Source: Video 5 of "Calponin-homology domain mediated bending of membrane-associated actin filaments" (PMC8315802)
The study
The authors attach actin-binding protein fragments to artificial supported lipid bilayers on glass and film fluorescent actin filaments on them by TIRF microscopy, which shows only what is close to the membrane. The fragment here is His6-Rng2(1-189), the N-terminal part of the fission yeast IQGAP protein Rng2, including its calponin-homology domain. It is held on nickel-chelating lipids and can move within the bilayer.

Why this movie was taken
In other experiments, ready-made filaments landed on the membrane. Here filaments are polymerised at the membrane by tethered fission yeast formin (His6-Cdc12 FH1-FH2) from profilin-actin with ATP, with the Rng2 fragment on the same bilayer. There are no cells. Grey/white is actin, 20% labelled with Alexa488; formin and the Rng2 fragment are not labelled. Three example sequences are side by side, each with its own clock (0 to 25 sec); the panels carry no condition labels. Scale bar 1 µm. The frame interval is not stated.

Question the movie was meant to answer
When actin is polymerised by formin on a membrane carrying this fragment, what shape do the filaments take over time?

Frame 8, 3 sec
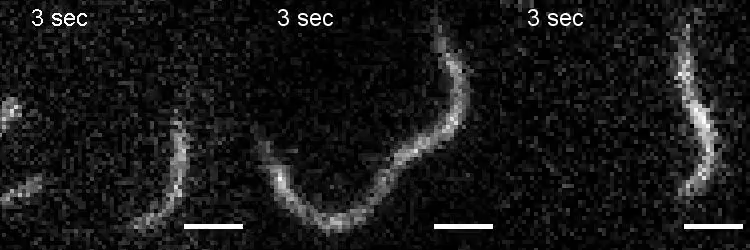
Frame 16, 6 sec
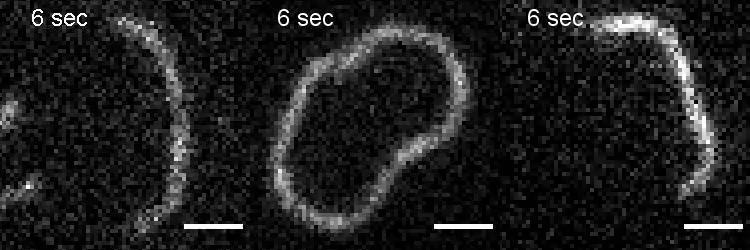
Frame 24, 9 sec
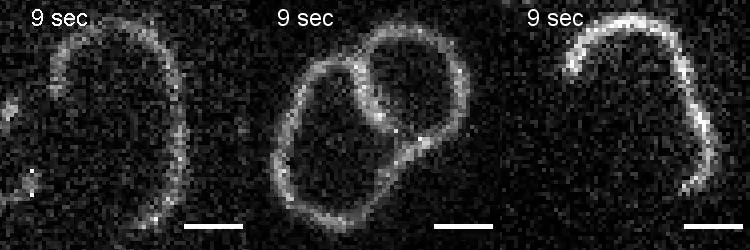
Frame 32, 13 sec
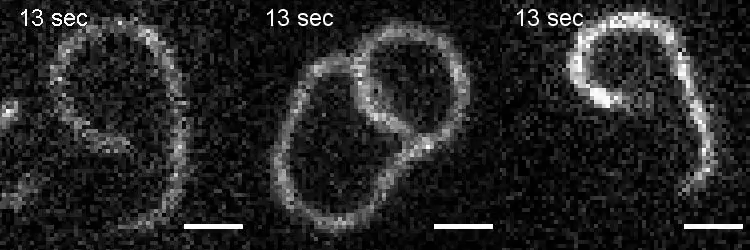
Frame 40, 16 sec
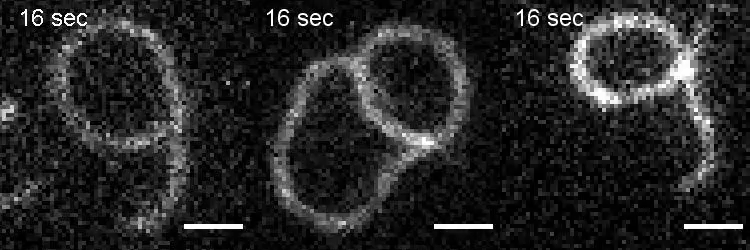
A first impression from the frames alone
Every filament curls in one sense, including the filament that lands at both ends. Frames: from about 9 s the landing end of all three filaments turns counterclockwise and keeps that sense through closure and into a second turn. In the second example both ends land. Followed along one fixed direction of the filament, the stretches at both ends bend to the same side, apart from one reverse-bent waist. The hooked tail of the third filament also fits the same sense as its ring. Established: actin is polar and helical, and trapped thermal bends should go either way. Inference: the tethered fragment probably makes a chiral contact that turns binding into in-plane bending of fixed sign. With three filaments and no polarity marker, chance and selection of examples remain possible.

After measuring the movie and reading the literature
One-way curling is real, already reported
All three actin filaments in the movie bend mostly to one side as they appear on the protein-coated membrane, which the authors already report with end-labelled filaments (14 of 14), while the way the moving tip advances suggests, without proving it, that filaments are settling rather than growing.

Nothing in this movie marks filament polarity or formin, so it cannot by itself test handedness relative to the plus end. What it shows is one-sided bending in 3 of 3 filaments. Panels 1 and 3 turn about 340 degrees counterclockwise from tail to landing tip, with at most 8 degrees the other way; panel 2 turns 502 against 34, mostly its waist. Second turns repeat the sense. Frame duplication, small drift and late saturation cannot set a sign. Against 'every', a nearly straight strand appears beside the third ring and does not curl. Panel 2 lands from its middle outwards, so its two tips travel in opposite senses while its flanks bend to the same side.

The chiral-contact interpretation is supported, but by the paper's labelled filaments. With capping protein on the plus end, 14 of 14 bend anticlockwise from it, with the tag at either terminus; I see this in 3 of 3 filaments of Videos 3 and 4. For the formin filaments and Video 5 the authors already write of 'uni-directional bending' and infer an oriented binding site. Formin with an ezrin domain makes no rings, although ezrin alone leaves some moderate bends. A review repeats the chirality. The finding is in the source paper. The contact that sets the sign remains untested.

Landing direction in the image is not fixed: Video 2 winds clockwise. Its polarity is unmarked, so this neither supports nor breaks the rule.

One detail is not discussed in the passages I read. The front advances at about 160-215 subunits/s, and in panel 2 at both ends. Cdc12 was measured at 9.6-20.5 subunits/s in 1.5 uM actin; linear scaling to 4 uM, my assumption, gives 26-55. Faster growth is known for mammalian proteins at very high actin. Speckles stay put in 3 of 3, so the contour is not pushed along, but a tip growing in place would look the same. Tip edges are broader than the filament is wide (0.14-0.19 against 0.08-0.09 um), which fits settling but also motion blur. I conclude that panel 2 is probably a grown filament settling, and panels 1 and 3 possibly so. Which end formin holds is unknown; my earlier idea that the plus end touches first does not fit panel 2.

This modestly limits the use of this movie to separate bending from landing. It does not weaken the conclusion that the fragment bends actin with a fixed hand. Labelled formin, scored in unselected fields, would settle it.

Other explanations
1. Chance or selection: about 0.25 for this movie alone; the paper's 14/14 makes it unlikely for the phenomenon. About 4% as the explanation here.
2. Formin torque sets the sign: capped pre-made filaments without formin bend the same way; formin with ezrin domain makes no rings. About 2%.
3. Flow sweeping free ends: tips turn over 300 deg and repeat on the same track. About 1%.
4. Trapped thermal bends: predict mixed signs, but 87-100% of length has one sign in 3 of 3. They may explain the waist. Under 2% for the main effect.
5. Mirrored image: would change the absolute hand only; not testable.
6. For the front, tip polymerisation instead of settling: stationary speckles fit this too, and the tip-sharpness test did not decide. It needs 160-215 subunits/s. About 20% for panel 2, 30-35% for panels 1 and 3.

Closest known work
PMC8315802 (source, opened): nearest known. Same effect, stated for formin filaments and counted with plus-end label. Left as new: only the tip speeds and two-ended extension in Video 5.
PMC10111394 (review, opened at passages): repeats 'consistently bent filaments anti-clockwise' and calls it chirality.
PMC9610768 (opened at passages): Rng2 CH domain in solution shortens helical pitch and kinks filaments; no handed membrane bending in passages read.
PMC5614989 (opened at passages): Cdc12 rates used for comparison.
PMC6867828 (opened at passages): mammalian profilin-actin plateaus near 500 monomers/s at very high actin, so the observed speed is not physically impossible; different proteins and concentrations.
PMC12867714 (abstract opening only): myosin XI drives chiral actin motion; different cause.

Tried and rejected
- Universal CCW landing in the image: rejected; Video 2 lands CW and so does the left tip of panel 2.
- My first reading that the formin-held plus end touches first: withdrawn for panel 2, which first appears mid-contour; only a guess for panels 1 and 3.
- Tip sharpness, settling (graded) vs growth (sharp): undecided. Edge sigma 0.19, 0.16, 0.14 um against 0.09, 0.09, 0.08 um across the filament (19, 12, 19 tips). Broader, but motion during exposure and alignment error could add this.
- Whole-contour sliding: not seen in 3 of 3.
- Handedness of unselected filaments in Video 1: no polarity mark, many S-shaped or nearly straight.
- Video 6 right: ring appears almost at once, direction unreadable.
- Panel 1 tip values that jump to the contour end at some frames were left out of the fit.

